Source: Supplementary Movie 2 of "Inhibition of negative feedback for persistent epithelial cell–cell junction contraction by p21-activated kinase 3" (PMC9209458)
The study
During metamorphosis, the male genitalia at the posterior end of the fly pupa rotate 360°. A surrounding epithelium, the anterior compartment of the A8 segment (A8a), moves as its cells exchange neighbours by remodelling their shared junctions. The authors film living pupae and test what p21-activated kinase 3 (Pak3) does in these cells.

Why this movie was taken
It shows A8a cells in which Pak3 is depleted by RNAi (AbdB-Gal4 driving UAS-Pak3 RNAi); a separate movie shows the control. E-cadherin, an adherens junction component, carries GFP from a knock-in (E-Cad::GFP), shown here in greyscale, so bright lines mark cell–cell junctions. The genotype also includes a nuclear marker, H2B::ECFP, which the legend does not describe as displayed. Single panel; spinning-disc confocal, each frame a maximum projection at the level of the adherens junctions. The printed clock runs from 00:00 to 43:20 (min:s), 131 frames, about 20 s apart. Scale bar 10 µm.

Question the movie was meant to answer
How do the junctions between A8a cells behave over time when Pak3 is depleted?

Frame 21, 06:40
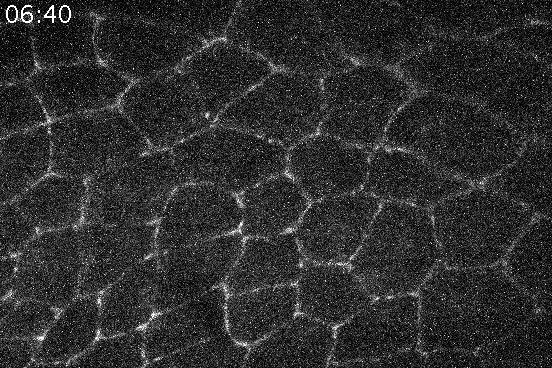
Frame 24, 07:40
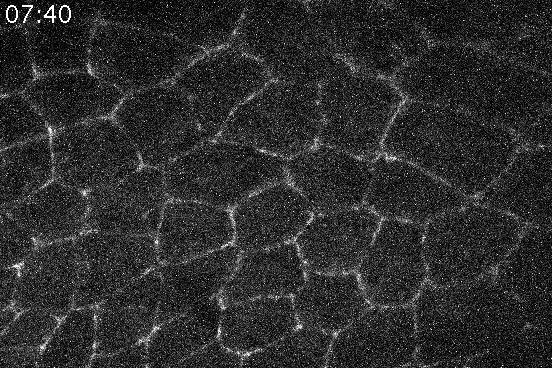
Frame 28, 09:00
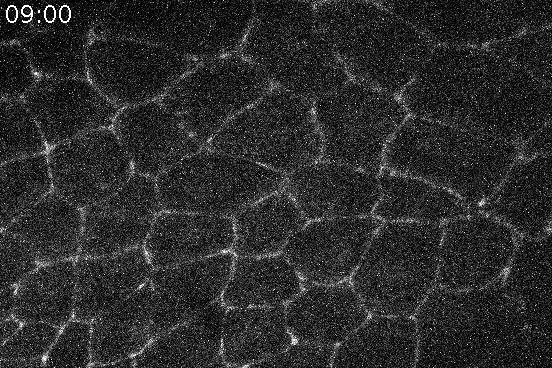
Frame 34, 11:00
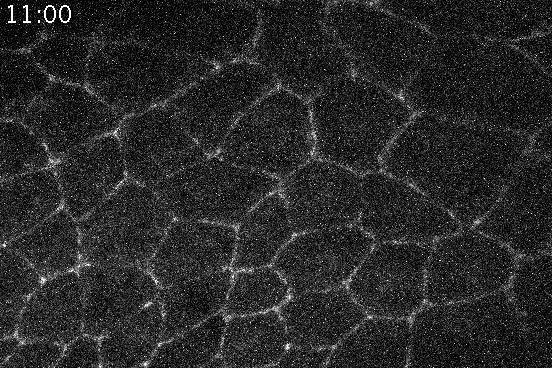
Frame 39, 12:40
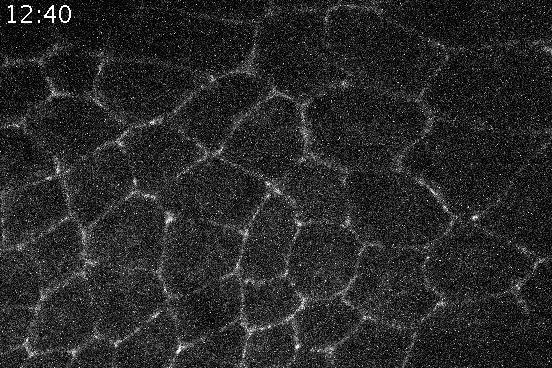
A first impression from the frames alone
One vertex fails repeatedly for half an hour while its neighbours recover. Seen: the notes treat these as separate events, but they appear to map to one place. A contact fades to a bright spot (06:40–11:00). It then refills, passes through an E-cadherin-poor swap (about 17:00–18:20), opens into separate bright ends (25:20–28:20) and closes with the old partners (about 30:00). From about 34:40 to 39:20 it carries a short blind stub. Inference: junction failure in Pak3-depleted tissue may have a local memory, such as a vertex with poor actin or tricellular support or one heavily depleted cell, rather than striking contacts at random. The background describes no such persistence.

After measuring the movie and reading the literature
One four-cell junction stays open, then closes
In one fly pupa with the kinase Pak3 depleted, a single point where four cells meet was followed for about 38 minutes: the cells began to swap neighbours, the visible adhesion protein was missing at the centre for roughly ten minutes, and the cells then went back to an earlier arrangement.

What could not be tested comes first. Whether this vertex fails more often than chance, whether Pak3 loss causes it, and whether membranes truly part are all untested: there is one site in one pupa, with no actin, vertex-protein, membrane or knockdown readout and no z-stack.

What is seen is that the listed events belong to one place. Tracks seeded at f21 and f82 keep a near-constant 12-18 px offset, about 2 um or less, over f21-119, and the same four arms can be followed from f12 to f127. Early, one arm shows a bright spot separated from a filled vertex. The arms then meet, with a short horizontal bridge near f47-48. From f55 they part vertically across an E-cadherin-poor contact, recollapse, and at f73-92 end in bright tips round a dark centre. A rosette at f93-97 resolves in the horizontal arrangement; a faint stub remains to about f121. Central signal is 0.06-0.17 of the arm signal at f60-87, against 0.66-1.09 at f20-55 and 0.82-1.07 at f104-123.

So 'repeatedly fails' should be narrowed to one long open episode preceded by a gap in one arm. The longest open run was 29 scored frames, about 10 min, against at most 9 in 43 other RNAi windows; but those were capped at 24 frames, and by fraction of time open the focal site (0.38) is no worse than the worst other window (0.41). The two scores also disagree at f20-29. Control runs of 17 and 13 frames fall on bright blobs. Two earlier detectors failed, one giving slightly more gaps in control. Sampled control frames show no open four-cell centre.

The simplest reading is one stalled, reversed neighbour exchange. It needs no local memory, because an unresolved site stays abnormal. The source paper has a class for vertices that form and revert, equally rare in control and RNAi. It also shows repeated shortening and re-extension and E-cadherin loss beneath aberrant protrusions, while its supplementary RNAi sequence shows a filled near-four-way stage. I found no persistent open vertex described there.

Persistent E-cadherin-poor gaps at exchanging vertices are known in the fly embryo, in wild type and for longer without Sidekick (PMC6894751). What is left as new is one example in Pak3-depleted genital epithelium. A vertex-sealing role for Pak3 is possible but weakly supported; z-stacks, a membrane marker and per-vertex counts in several control and RNAi pupae would decide.

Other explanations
(1) Local memory (weak vertex support or one strongly depleted cell), about 10%. For: one site over 38 min, longest open run measured. Against: a single continuous unresolved exchange gives the same record; fraction of open time is not unique (0.38 versus 0.41 elsewhere); no test of recurrence against chance was possible. (2) Ordinary stalled exchange unrelated to Pak3, about 30%, included in the 75% above. For: equal growth-defect frequency, wild-type embryonic gaps. Against: no comparable open centre in sampled control frames, from one control pupa. (3) Junction locally leaving the projected slab, about 10%. Projection at junction level, 1 um steps. Against: arm tips a micrometre or two away are brightest while the centre is dark. Not excluded without z-stacks. (4) Mis-linked vertices, below 5%: two-way tracking and every-frame view argue against it. (5) Membrane separation versus E-cadherin loss with membranes touching: undecidable, no membrane marker.

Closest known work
Nearest opened: PMC6894751 (passages). Same: E-cadherin-poor apical gaps at centres where four or more cells exchange, present in wild type, more numerous and longer-lasting without Sidekick; four-cell gaps eventually resolve. Differs: Pak3 RNAi, pupal genital epithelium, and reversal to an earlier arrangement. What is left as new: a single example of a roughly 10-min open four-cell centre in a Pak3 RNAi pupa. PMC9209458 (source, opened): reversal class and E-cadherin loss at protrusions, no open centre found. Not opened, search openings only: PMC6037471, PMC13741950, PMC8887740, PMC5711895. PMC6894751 also cites a Sidekick study in the genitalia disc (its ref. 57) that my search did not find; it may be closer.

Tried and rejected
Global phase correlation not used for linking. Watershed gap detector rejected: false edges, its ten longest tracks did not include the focal gap, and it gave slightly more gaps in control (27.4 versus 24.8 per 10,000 junction px), against the reading, though invalid. Radial dark-centre detector rejected as non-specific: 149 detections per frame in RNAi, 68 in control. First connectivity version: only 6 RNAi and 16 control windows, with focal frames often unscorable. Revised version used with limits: windows of at most 24 frames, repeated vertices, brighter control, focal centre hand-placed while others were auto-tracked. None gives a valid null for recurrence.

